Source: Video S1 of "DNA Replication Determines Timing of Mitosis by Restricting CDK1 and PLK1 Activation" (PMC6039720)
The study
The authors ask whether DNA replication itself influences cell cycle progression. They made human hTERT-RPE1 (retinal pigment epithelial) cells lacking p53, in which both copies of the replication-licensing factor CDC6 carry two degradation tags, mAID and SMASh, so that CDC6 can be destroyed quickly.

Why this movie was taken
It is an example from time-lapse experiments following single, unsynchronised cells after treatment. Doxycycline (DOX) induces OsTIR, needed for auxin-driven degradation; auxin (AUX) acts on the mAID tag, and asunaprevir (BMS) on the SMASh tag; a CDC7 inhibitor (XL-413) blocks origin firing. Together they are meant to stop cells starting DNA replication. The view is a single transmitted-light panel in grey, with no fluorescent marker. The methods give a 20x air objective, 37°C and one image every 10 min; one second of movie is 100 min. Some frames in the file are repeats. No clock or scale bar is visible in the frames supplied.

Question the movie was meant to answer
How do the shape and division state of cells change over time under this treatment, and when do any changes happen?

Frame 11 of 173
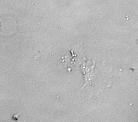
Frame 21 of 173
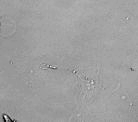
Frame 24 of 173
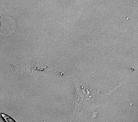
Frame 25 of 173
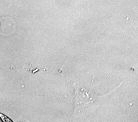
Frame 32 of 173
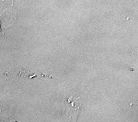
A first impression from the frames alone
The daughters appear to enter mitosis without having doubled in size. Seen: judged by eye, the daughters' balls are about three quarters to five sixths of the mother's diameter at frame 7. If all three are spheres, the two daughters together have roughly the mother's volume, so each rounds near its birth size. Established: proliferating animal cells usually regain about the mother's size before dividing again. Inference: loss of the replication brake may also let mitotic entry escape size control, because the shortened interphase leaves too little time to grow. The notes never compare the sizes. Focus, dark edge fringes and mitotic swelling make the estimate rough.

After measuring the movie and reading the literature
Daughters round up smaller than their mother did
In this one family, two human daughter cells (2 of 2) that round up about nine hours after birth look smaller than their mother did at division, but flat images without an untreated comparison cannot show that they escaped size control.

A dividing cell normally grows before it divides again. The first reader noticed that the two daughters here round up smaller than their mother, and proposed that blocking replication lets mitosis escape size control. The tests that idea needs (calibrated volumes, an untreated mother-daughter pair, growth through interphase) cannot be run on one flat movie, and the paper's only other images point the other way.

The size difference itself is visible, in 2 of 2 daughters of one lineage. The mother, with a metaphase plate at frame 7, has an equivalent diameter of 20.3 px. Her daughters measure 16.7 and 17.5 px about half an hour after they begin to round, and 15.9 and 16.7 px at frame 77. A large swing in edge contrast moved diameters by only 0.2 px, though focus itself was not tested.

The volume claim is softer. Treated as balls, the daughters sum to 1.20 mothers at the matched time and 1.03 at frame 77. The near-perfect match to one mother comes partly from choosing a frame after the arrested cells had contracted: the sum slides from 1.29 to 0.88 between frames 65 and 130. The mother is less round and her height is unknown; plausible shapes give 1.11 to 1.62. As a check, the newborns at frame 8 should sum to about one mother; they give 0.80 to 1.15 depending on the edge used. None of these values reaches 2, so 'not doubled' is likely; 'no growth' is not shown.

Is it remarkable? The daughters had about 9 h before rounding, against roughly 16 h in controls, a shortening the paper plots. Ordinary exponential growth would give a sum near 1.5, inside the shape range but above the central value. Less time to grow is the plainest explanation, perhaps with slowed growth in drugged cells. That cause is inferred.

Figure S4 shows three control and three treated mitoses in tiles of equal pitch. By eye all three treated cells are wider than the controls, about 1.2-1.4 times. Scale is not stated, two may be flatter and their mothers are not shown, so this is weak, but it speaks against small mitoses as a general effect.

The literature makes doubling a poor yardstick. RPE1 cells are near-adders with a lower mitosis-to-birth ratio than other lines, and RPE1 cells with cycles shortened by cyclin E1 keep their size by growing faster. Ten searches returned no measurement of mitotic size after loss of replication initiation. What remains is a modest size deficit in one lineage; escape from size control is untested.

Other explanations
1. Shape and stage error makes up much of the deficit: the mother is less round and perhaps flatter, and the daughters shrink while arrested. For: the sum drifts 1.29 to 0.88 with frame; shape alone moves it 1.11-1.62; the newborn check is off by up to 20%. Against: full doubling needs a sum of 2, which no shape tried reaches. About 20% as main cause.
2. Mitotic entry escapes a size gate because the replication brake is gone (first reader's reading). For: 2 of 2 sisters enter early and small. Against: no untreated pair, no measured threshold, and 3 of 3 treated cells in Fig S4 look wider than the 3 controls. About 10%.
3. Drug toxicity lowers growth independently of mitotic timing. For: entry/birth only 1.04-1.32; one daughter blebs apart from about frame 139. Against: no growth measurement in interphase. About 12%.
4. The rounding is not mitosis but rounding of sick cells. For: no metaphase plate or anaphase was seen in the daughters; the right stays round about 12 h and the left longer. Against: smooth retraction and rounding, the authors' scoring as mitosis, and mitotic figures with about half the mock DAPI and few anaphases after 48 h of CDC6 degradation alone (Fig S3E-G). About 3%.

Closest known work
Nearest: PMC6031432 (opened, passages): RPE1 cells with shortened cycles. Cyclin E1 overexpression leaves the size distribution unchanged through faster growth; cyclin D1 also shortens the cycle but acts differently on size. Same: cycle length against size in RPE1. Different: populations after 77 h, not single mother-daughter pairs in the first early mitosis, and no replication block.
PMC6095894 (opened, passages): volumes from birth to mitotic entry, including RPE1; near-adder; RPE1 has a lower overall mitosis/birth volume ratio than other lines (number not seen). Untreated cells only. It weakens 'must double' as a yardstick.
PMC6039720 (source, opened): same cells and early mitosis; no size comparison found.
PMC12008674 (opened, passages): model where very low Cdc6 gives early mitotic kinase activation and a shorter cycle; no size result in the passages returned.
PMC10295169, PMC9635308, PMC7423972: search hits only, not opened.
Left as new: a rough size ratio for one lineage whose replication initiation was targeted.

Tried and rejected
Whole-outline ring tracing was replaced by ellipse fits without the debris sector; mother 20.6 became 20.3 px. Inner and outer edges were also fitted; the inner edge gives a larger left-right difference and fails the newborn check by 20%. Late frames of the right daughter (140, 145) were dropped because it was blebbing. Birth sizes at frame 8 are rough: the pair is not round and the upper cell carries debris. Source files of Fig S4 were sought for pixel measurement: none, so those sizes are by eye. The ten searches returned no measurement of mitotic size after loss of replication initiation.

